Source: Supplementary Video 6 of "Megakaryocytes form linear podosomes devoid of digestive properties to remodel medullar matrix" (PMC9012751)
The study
The authors culture mouse bone marrow megakaryocytes, the cells that make platelets, on fibrillar collagen I and examine their podosomes (F-actin-rich contacts with the matrix) during maturation. They call round ones dot-like podosomes and elongated ones along collagen fibres linear podosomes.

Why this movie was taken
It is one of several live recordings of podosome dynamics. Cells were differentiated for 3 days with thrombopoietin and plated on Horm collagen I; the figure legend gives 5 h of culture. No inhibitor or mutation is mentioned. Green is Lifeact-GFP, which labels F-actin; collagen is not shown. Single-panel confocal time-lapse of a small cropped area, with no printed clock or scale bar. The supplement gives one frame every 13.9 s, so 211 frames span about 49 min. The video number follows from the caption and file order; the frames carry no label to confirm it.

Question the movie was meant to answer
How do the shape, length, number and continuity of F-actin structures change over time, if at all, and how are dots and lines related?

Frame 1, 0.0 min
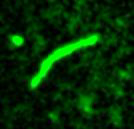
The megakaryocyte is gripping collagen I through podosomes, actin-based contacts on its underside. In podosomes generally, Arp2/3 and WASP build a branched F-actin core, which integrins and adaptors such as vinculin and talin surround and myosin-linked filaments tie to its neighbours. The core lasts only while polymerisation matches disassembly, so even a steady podosome is constantly rebuilt. In other work, dot-like megakaryocyte podosomes are linked to matrix degradation and to crossing the vessel wall before platelet release, whereas linear ones in mature cells are thought to pull on collagen I without degrading it (PMC12364889). Lifeact-GFP reports only the F-actin here, so adhesion proteins and collagen must be inferred.

At this moment, after about 5 h on collagen, the cell holds both podosome forms at once. One linear podosome runs as an unbroken, gently curved band of dense F-actin, probably following a collagen fibre that concentrates receptor engagement along its length. It narrows slightly near one end, a possible weak point, but the near-saturated signal could hide separate cores packed inside. A single dot-like podosome stands apart from the other side of that end, and the surrounding cortex carries only faint, diffuse actin patches that may be small or nascent assemblies.

One frame cannot say whether dots merge into lines, lines break into dots, or each forms independently; the recording tests this by following their continuity.

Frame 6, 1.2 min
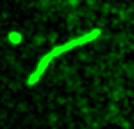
The linear podosome is remodelling internally while staying one continuous F-actin structure. The band thins and thickens at different places: the narrowing near the end beside the dot, which I called a possible weak point, has largely filled in without breaking, while the far arm thinned briefly and now the region by the bend looks narrower. This fits local shifts in the balance of polymerisation and disassembly, perhaps among closely packed cores, though saturation hides them. The far arm has also straightened and extended slightly, mostly in the first 40 s or so. Actin assembly at that tip, myosin tension or a shifting collagen fibre could each explain it; the small displacement shared with the dot is more likely drift or whole-cell movement.

The dot-like podosome persists and has become rounder and slightly larger, suggesting modest net actin gain, but it neither approaches nor joins the line. The faint cortical patches appear and fade within a frame or two, and none has matured into a podosome.

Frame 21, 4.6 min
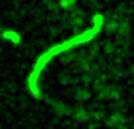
The megakaryocyte is now lengthening its linear podosome at both ends, by very roughly a third, while the middle stays in place. One end never retreats as the other advances, so net actin assembly at the tips explains this better than sliding. At the far tip, a faint extension becomes a bead-like segment by 2.3 min, is set off by a slight notch at 3.5 min, then turns sharply. That stepwise look suggests new cores nucleating against existing ones, probably through Arp2/3, though saturation hides any units. The opposite end grows more steadily and curls back, with a faint actin streak just beyond it in the latest frame.

The dot-like podosome stretches into a short curved rod without fusing with anything resolvable, so elongation from a single dot looks possible here; an unresolved second core could also explain it. My earlier reading of rounding was only transient. The tight turns weaken the single-fibre idea: the tips may be switching fibres, or growing with little guidance.

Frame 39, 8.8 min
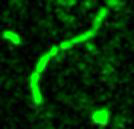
The megakaryocyte's linear podosome has abruptly lost its continuity, resolving into a chain of unequal F-actin segments. A notch at the far bend at 6.7 min had refilled by 7.4 min, and the line was still unbroken at 8.1 min. By 8.8 min it has a near-complete gap mid-line, further constrictions and a dimmer far arm. Actin disassembly probably outpaced polymerisation locally, perhaps helped by myosin tension, and the falling signal may be exposing cores that saturation hid. The gap opens where the band had been thick, so my weak-point idea fails. A focal shift could contribute, but the nearby rod stays bright and unsplit.

Meanwhile the cell assembles a large, compact F-actin spot well away from the line, from a faint patch at 8.1 min. If it is a podosome, dots can form without line fragmentation. The streak seen beyond the near end vanished without maturing; that end straightened and lengthened slightly instead, while the far arm thinned before regrowing outward.

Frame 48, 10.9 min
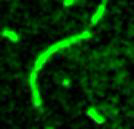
The megakaryocyte is rebuilding most of its fragmented linear podosome, showing that the break-up was reversible. Loss deepened first: by 9.5 min the half toward the far arm had dimmed into separate beads and the arm had detached at the bend. From 9.7 min the beads brightened and the gaps filled, leaving a smooth, continuous arc by 10.9 min. The beads barely moved, so local repolymerisation explains the repair better than dots migrating together. Adhesion proteins and collagen contact probably persisted beneath the gaps, guiding actin back along the same track. A later gap nearer the other end also closed within about 14 s.

The far arm recovers its F-actin but stays separate, so the bend, notched earlier at 6.7 min, may be a lasting boundary. The large compact spot narrows within about 40 s, becoming a short rod without merging with another podosome, perhaps as its actin becomes confined along a fibre. A small new dot appears inside the arc in this last frame; its persistence is untested.

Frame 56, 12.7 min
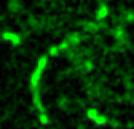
The megakaryocyte is dismantling its linear podosome again, starting at the bend. A faint actin bridge first rejoins arc and far arm at 11.1 to 11.6 min, so the bend is weak but bridgeable, not the lasting boundary I suggested. The bridge then frays, and F-actin loss works back along the arc, leaving shrinking beads by 12.7 min while the mid-line stays bright. The far arm shortens to a compact spot, so a line can leave dot-like remnants. Local disassembly probably outpaces Arp2/3-driven assembly; the old rod stays bright, arguing against general focus loss.

At the opposite end, a separate dot appears just beyond the tip and persists, with a thin actin thread nearly reaching it by 12.7 min. That supports growth by new cores ahead of the line. The newer rod develops two lobes from 11.6 min, suggesting two cores. The small dot inside the arc vanished within one frame, while another near the bend flickers at one site, perhaps repeated nucleation at a single contact.

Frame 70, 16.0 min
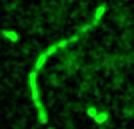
The megakaryocyte has repaired the line again and gone further, joining arc, far arm and end dot into one long, nearly continuous linear podosome. Stationary beads near the bend brighten and a new one fills in beside them by 13.9 min, while the far arm's compact remnant regrows toward them. A faint bridge spans the gap at 14.4 min and strengthens by 14.8 min, though it is still thin and beaded. Because the beads hold their places, local repolymerisation between persistent cores, probably over retained collagen contacts, explains this better than migration. The far remnant was thus a site for regrowth, not an end state.

At the opposite end, the separate dot stays put while the actin thread reaches it and thickens: direct evidence here of a dot being incorporated into a line.

The newer rod resolves into two touching dots, strengthening the two-core reading. Inside the arc, the site that flickered earlier assembles actin again, brightening to 14.8 min and still present at 15.3 min before it is gone by 15.5 min. A contact can therefore be reused away from the line too, but strong actin assembly alone does not ensure persistence.

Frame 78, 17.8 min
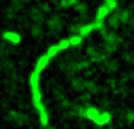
The megakaryocyte is consolidating its repaired linear podosome by building up actin at fixed sites along it. The faint bridge near the bend first weakens into separate patches by 16.7 min. From 16.9 min each bead brightens and widens roughly in place until neighbours nearly touch, so the repair looks like net polymerisation at persistent cores, with the intervening actin filling in afterwards. The link to the far arm remains the most labile, almost open at 17.6 min and bridged again at 17.8 min. The notch between arc and mid-line also closes.

The far arm lengthens from 16.9 min until it leaves the field, and by 17.8 min its tip shows a distinct second bead, consistent with growth by adding cores.

The two dots of the newer rod, barely separated at 16.7 min, become one thick V by 17.6 min, so splitting is reversible here too, though saturation may hide a boundary. A focal shift could add to the shared brightening, but hardly explains the tip growth.

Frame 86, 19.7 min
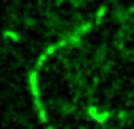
The megakaryocyte is taking F-actin out of its linear podosome again, a third major loss after those near 9 and 12.7 min. The far arm weakens first, losing its newly added tip bead by about 18.8 min, when the link at the bend is open. A faint, partial bridge at 19.0 min does not hold. By 19.5 min the bead next to the bend has become dim and diffuse, and beading reaches well back along the arc, leaving the mid-line brightest at 19.7 min. Local disassembly probably outpaces Arp2/3-driven polymerisation, yet the beads stay roughly in place, so their adhesive contacts may persist.

Unlike at 12.7 min, both rods also thin by 19.7 min, while keeping their shapes. A cell-wide fall in actin assembly or tension could link them, but a focal shift could also contribute; the much deeper loss around the bend still points to a local weakness.

The side streak seen near the bend at 18.5 min is gone by 18.8 min, so no branch was established.

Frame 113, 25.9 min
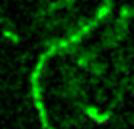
The megakaryocyte first loses more F-actin, then restores it along the whole linear podosome before losing it again. The loss is deepest near 20.4 min, when the far arm is cut off at the bend. Actin crosses the bend by 20.8 min, and the line thickens to two maxima near 22 and 24.5 min. Even then, bright beads near the bend stay separated by narrow gaps, and a notch splits the mid-line from the near end. These constrictions fall at nearly the same places as in the earlier losses, which strengthens the view that linked cores form the line, and corrects my suggestion that intervening actin fills in once beads grow. What changes is how far each gap fills: the bend link, previously the most labile, stays bridged in the frames through 25.0 min.

By 25.9 min the line is thinner and the bend link faint, yet the mid-line looks smoother and the near end reaches the field edge. Actin content and continuity can therefore change separately.

The V divides at 20.6 min and rejoins within about 40 s. Both rods broadly thicken and thin with the line. Shared regulation of actin assembly or tension is possible, but the whole field also shifts sideways and back over these minutes, so a linked change of focus could do the same. New dots beside the far arm and inside the arc remain untested for persistence.

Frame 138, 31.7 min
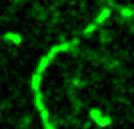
The megakaryocyte deepens the loss from its linear podosome, then rebuilds it one segment at a time: the arc regains F-actin and continuity while a gap opens toward the far arm. By 26.4 min the line is faint and broken over most of its length and the outer rod is thin, while diffuse actin has not dimmed and the V-shaped rod stays bright. Beads sharpen by 26.9 min and thicken into a nearly smooth band by 28.7 min. The bead at the end of the arc joins it by 29.9 min, separates at 30.8 min and rejoins by 31.7 min, so dot and line can be alternating states of the same site. Its neighbour fades to a faint stub, opening a gap to the far arm, which fuses into one rod around 28.7 min and then divides in two where it once turned sharply.

Both rods are bright at 31.7 min, so local core turnover explains the gap better than defocus. The gap lies on the arc side of the old turn, which has largely straightened, and notches there and along the arc reopen at the places where they opened before. That fits a row of cores with fixed boundaries, each boundary filling to a different degree.

The dot beside the far arm persists and elongates without clearly joining it, whereas the one inside the arc is lost by 27.8 min; nearness to the line may favour survival, but two dots cannot show that.

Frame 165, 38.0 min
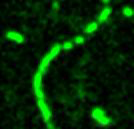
The megakaryocyte refills the weak stretch of its linear podosome between arc and far arm. The faint stub regrows into a bright bead by 32.9 min, so even a nearly lost core site can be reused. From 33.8 to 35.9 min actin links arc, beads and far arm into an almost continuous, thinning line.

By 37.1 min the arc looks dim and beaded, and by 38.0 min it is a smooth, bright band. This swing cannot be read as rapid loss and repair, because the diffuse actin all over the field falls by about half at the same moment; a similar fall near 32.4 min left the line bright. A focal shift probably explains much of both, and the V-shaped rod, too bright for its changes to register, does not argue against it. What differs between neighbours is safer: the two sites beside the arc brighten but remain separate dots, and the far arm divides in two. Continuity therefore depends on more than actin amount, perhaps core spacing or linking filaments. Actin also reappears beyond the far tip.

The V compacts into one thick rod, while the elongated dot beside the far arm rounds up, so its elongation was reversible.

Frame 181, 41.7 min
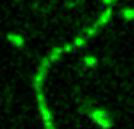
The megakaryocyte adds the two dots beside the arc to its linear podosome one after the other, then the links reopen in reverse order. The dot nearest the arc touches it by 38.7 min and blends in by 39.2 min; the second joins by 39.8 min, but is pinched off again by 40.5 min. Both nearly hold position, so actin filling in between fixed cores explains the joining better than migration. The gap from the second dot to the far arm never fills and stays the deepest. The mid-line opens briefly at 39.6 min and closes within two frames, a local change that focus does not explain.

By 41.7 min the arc has dimmed into beads and the first dot has shrunk and separated. Diffuse actin has fallen by about half by then, so focus probably shares in this dimming, and the isolated podosomes are too saturated to rule it out.

Inside the arc, a dot appears by 40.5 min at nearly the site that flickered and brightened at 11.8 to 15.3 min, which suggests a reusable contact rather than a fragment of the line. Outside the far arm, a pair of podosome-like spots shows at the field edge from 38.9 to 40.5 min and then fades. The V-shaped rod also narrows between its lobes by 40.5 min, then rejoins.

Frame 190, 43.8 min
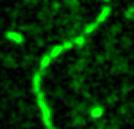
The megakaryocyte loses some podosomes while its linear podosome endures. F-actin dims everywhere by 42.2 min, line, separate podosomes and diffuse actin alike, and all but a few structures brighten together by 43.1 min. Such a shared fall and return is probably mostly focus, so it gives no clear evidence of disassembly and repair. The line comes back on the same track with visible notches at the same places, and the two sites beside the arc link to each other by 43.6 min.

The changes that run against this common brightening are the informative ones. The two-lobed rod on the arc's inner side separates into two dots by 42.6 min. The outer dot is gone by 43.1 min while its partner stays bright, strong evidence that the lobes were separately regulated cores and that a rod can become a dot by losing one. Local disassembly outpacing polymerisation at one core would explain this.

The dot inside the arc fades by 42.4 min, returns only weakly and is gone by 43.8 min, so its persistence was brief. The long-lived dot beside the far arm also weakens after 43.3 min while the line stays bright, another selective loss.

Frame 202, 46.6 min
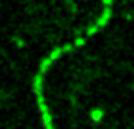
The megakaryocyte is dismantling the rod on the arc's outer side while keeping its linear podosome. The rod, thick at 43.8 min, thins into two lobes by 44.7 min, then dims almost in place. Its outer lobe is nearly gone by 46.1 min, and only a faint remnant is left at 46.6 min. Most of this loss comes while diffuse actin and the dot inside the arc stay bright, so local disassembly outpacing Arp2/3-driven assembly explains it better than defocus. Unequal lobe loss again suggests separately regulated cores, though regrowth remains possible.

Outside the far arm, a pair of podosome-like spots is bright from 44.0 to 44.9 min, at nearly the place where one stood around 39 min, and is largely lost by 45.4 min while still in view. That is another separate assembly and loss without any visible exchange with the line.

The line itself goes from a smooth arc joined to the first site beside it at 44.7 min to a row of regular beads by 46.6 min, but diffuse actin is falling by then, so focus may exaggerate the change. The bead at the base of the far arm turns diffuse at 45.6 min and sharpens by 46.1 min, consistent with reuse of a retained adhesive site. The bead beyond the far tip comes into view as the field drifts and also showed near 41 min, so it need not be new growth.

A small dot inside the arc at 45.6 min is gone by 46.1 min, another brief assembly.

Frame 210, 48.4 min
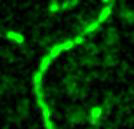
The megakaryocyte regrows the rod it had seemed to be dismantling. The outer rod returns from its faint remnant along the same axis, regaining both lobes by 47.5 min, while the line is still dim, and becoming one thick rod by 48.4 min. The lost outer lobe was therefore reusable, probably because adhesion and collagen contacts outlasted its actin.

The linear podosome dims at 46.8 min and brightens from 47.3 min, but diffuse actin falls by more than half and returns over the same minutes. This shared swing is probably mostly focus, and it cannot be counted as another cycle of disassembly and repair. Differences between neighbouring segments are more telling. By 48.4 min the first site beside the arc has fused with it, while the second stays small and pinched. The far arm, one rod at 48.2 min, narrows in two again, and the mid-line thins, so segments still behave separately.

Outside the far arm, a dot reappears by 48.2 min and gains a short row of neighbours by 48.4 min. It lies close to where a pair stood at 44.0 to 44.9 min, so this is probably renewed actin assembly in a recurrently active patch rather than a first appearance; whether it will last is untested.

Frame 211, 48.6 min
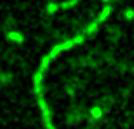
In its last 14 s on record, the megakaryocyte changes how its linear podosome is linked and assembles a dot nearby. The second site beside the arc, pinched off at 48.4 min, now joins it, while the adjacent far-arm segment shortens and dims, leaving only faint actin on either side of it. The gap between that site and the far arm was already the deepest and now deepens, so the weak point stays put while its neighbour fills. Actin gain and loss at neighbouring, nearly stationary sites again favours local core turnover over sliding or general defocus.

On the far arm's inner side, a diffuse patch condenses into a compact, bright dot, so strong F-actin assembly can take under 14 s without any visible line fragment supplying it. It lies almost where the long-lived dot faded around 44 min, which makes a retained adhesive site plausible, though the dot's persistence cannot be tested.

The row outside the far arm persists, and its two fainter members now link into a short rod beside the still separate first dot. A nascent line built from neighbouring cores is possible, but earlier spots in this patch faded within about two minutes, and the recording ends before this one can be shown to last.

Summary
The megakaryocyte holds collagen I through podosomes whose F-actin is constantly rebuilt. In podosomes generally, Arp2/3-driven polymerisation is balanced by disassembly, while integrins and adaptors anchor the core. Here the cell starts with one smooth linear podosome and one dot. By 4.6 min it has lengthened the line by about a third, at both ends, and the dot has become a short rod. The line stays unbroken until 8.3 min, fragments at 8.6 to 8.8 min and is largely repaired by 10.9 min. From about 12 min it is segmented, and F-actin falls and returns around 13, 20.4, 26.4 and 30.8 min. Beads nearly hold their places, and the gaps open at the same sites to the end, so local repolymerisation, probably over retained adhesions, explains repair better than migration. Rods also split, rejoin and shrink to dots. The deep dimming near 37, 42 and 47 min affects diffuse actin as well and is probably mostly focus, so it is not counted as loss and repair. By 48.6 min the line spans the field as linked segments, and a short row of podosomes stands outside the far arm, in a patch where others came and went.

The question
The movie answers partly. It clearly shows that linear podosomes change length, width and continuity within minutes, and that the number of separate structures rises and falls. Dots and lines interconvert in both directions: the line resolves into beads (8.8, 12.7, 19.7, 26.4 min) and fills back in (10.9, 17.8, 28.7 min), a dot is incorporated at the near end (12.7 to 16.0 min), and a rod becomes a dot when one lobe vanishes (42.6 to 43.1 min). Dots also form without visible line fragmentation (8.3 min). The recurring gap positions favour a line made of discrete cores, but saturation hides the interior of the early smooth band. Collagen guidance cannot be judged, and this is one small region of one cell.

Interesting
Podosome sites seem to be remembered. From 12 min onward the main gaps reopen at nearly the same, roughly evenly spaced places, and the outer rod's lost lobe returns in place (46.6 to 48.4 min). The last dot forms almost where a long-lived one faded around 44 min. Memory is not confined to the line: one site inside the arc assembles actin at 11.8 to 15.3 min and again at 40.3 to 42.2 min. Adhesions or collagen contacts may outlast the actin. I am fairly confident of the reuse, not of its cause; imaging vinculin or talin, Lifeact and collagen together would test it.

The line and separate rods often thin and brighten together, which would suggest coordinated actin assembly or myosin tension. Dendritic-cell podosomes do oscillate every five to eight minutes through polymerisation and myosin (PMC10202956). Here, however, the whole field shifts sideways and back about every 4.8 min, diffuse actin dims at the same interval from about 18 min, and another movie of this series shows the same sideways period, which points to the instrument. Confidence in shared biological rhythm is therefore low; z-stacks with a membrane reference, then myosin or Arp2/3 inhibition, would separate these.

The line's change at 8.6 min is harder to blame on focus: it had stayed unbroken until then, diffuse actin did not dim, and a neighbouring rod stayed bright. Losing a smooth, dense band and gaining lasting boundaries may mark a switch in how neighbouring cores are linked. Confidence is moderate; unsaturated imaging of F-actin with myosin IIA would test it.

